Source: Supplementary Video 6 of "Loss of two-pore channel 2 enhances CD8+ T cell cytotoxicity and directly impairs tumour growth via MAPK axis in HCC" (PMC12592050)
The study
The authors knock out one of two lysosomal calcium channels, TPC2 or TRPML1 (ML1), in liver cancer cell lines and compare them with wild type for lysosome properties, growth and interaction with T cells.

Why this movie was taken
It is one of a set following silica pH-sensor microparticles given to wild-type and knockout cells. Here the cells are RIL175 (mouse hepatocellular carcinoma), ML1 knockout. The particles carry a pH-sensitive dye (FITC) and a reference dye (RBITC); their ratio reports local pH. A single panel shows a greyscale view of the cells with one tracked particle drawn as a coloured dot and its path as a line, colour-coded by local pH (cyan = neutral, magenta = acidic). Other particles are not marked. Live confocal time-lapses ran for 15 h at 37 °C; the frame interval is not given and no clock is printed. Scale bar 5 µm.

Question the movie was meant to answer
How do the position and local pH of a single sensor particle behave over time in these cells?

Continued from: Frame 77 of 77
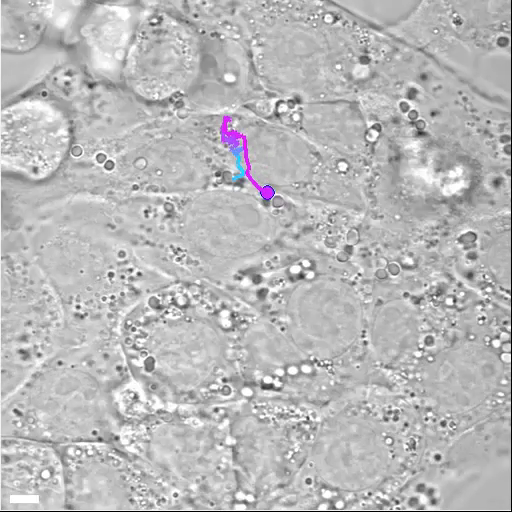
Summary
RIL175 cells lacking TRPML1 are carrying silica pH sensors while they spread, rearrange and divide. An engulfed particle normally acidifies as V-ATPase pumps protons in and endosomes and lysosomes fuse with its compartment, while motors can draw it toward the nucleus. If the 77 frames evenly span 15 h, each interval is about 12 min; the interval is not given, so times are tentative.

The tracked particle starts near neutral and moves about 5 µm, mostly by frame 5. Its surroundings acidify from frames 8 to 24 (roughly 1.5–4.5 h), most steeply at 19–22. They lose about a tenth of the colour scale at frames 32–36, stay unsettled to 43, then acidify again from 44 and reach a steadier, stronger level by 46–49 (about 9–9.5 h). This suggests uptake, a partly reversible acidification, then a balance between proton pumping and leak. It moves little until a 5 µm run at frames 67–70 and a 4 µm shift at 73–77, much of the latter probably carriage by rearranging cells.

Meanwhile the cells close gaps, and four clear divisions complete near frames 18, 47, 62 and 76. Three more are possible at the edges of the field, near frames 47, 71 and 77.

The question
The movie partly answers it. For this one particle, position and pH change largely independently: it reads near neutral during most of its early move, acidifies with little travel (8–24), then stays mostly acidic while wandering (24–67) and during the later moves (67–77). It ends about 6–7 µm from its start, beside a cell border, without sustained perinuclear delivery. Acidification is therefore possible without TRPML1. In other epithelial cells, V-ATPase acidifies bead phagosomes well before lysosomes fuse with them [PMC2699028], so the pH drop alone does not show fusion.

The paper's single wild-type and TPC2-knockout RIL175 particles also become acidic with net moves of about 5–8 µm. The wild-type particle is already partly acidic at its first frame, so onset cannot be compared. One particle per line cannot show whether TRPML1 loss changes speed, final pH or transport. Uptake is inferred from the pH drop, the host cell stays ambiguous, motor transport cannot be separated from cell movement, and the colour scale gives no exact pH.

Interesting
1. Dividing cells share visible granules unevenly. One daughter takes a dark cluster at frames 16–18, and visible granules favour one daughter at 62 and 76, but not at 47. Daughters could begin with different lysosome loads. I am moderately sure for the first division, less for the others because of focus. LysoTracker or LAMP1 imaging in three dimensions, in wild type and knockout, would test it.

2. The main acid drop takes hours if frames are 12 min apart, against mean times of about 16–20 min for similar silica sensors in breast cancer cells [PMC9052195], and it partly reverses once. Delayed uptake, slow maturation or an open, leaky compartment could explain this. Confidence is low for one particle. An impermeant quencher to date uptake, with pH read for every particle at known intervals, would test it.

3. The tracked particle seems to travel with the same two neighbours: a pair flanks it at frames 1–5, 33–35, 52–57 and 70–76, and particles go with it on the late run at 67–70 while nearby nuclei barely move. They may share a compartment, or be stuck together. Dynein transport of the group is plausible, but cytoplasmic flow could do the same. Membrane and microtubule labels with acute dynein inhibition would test it.

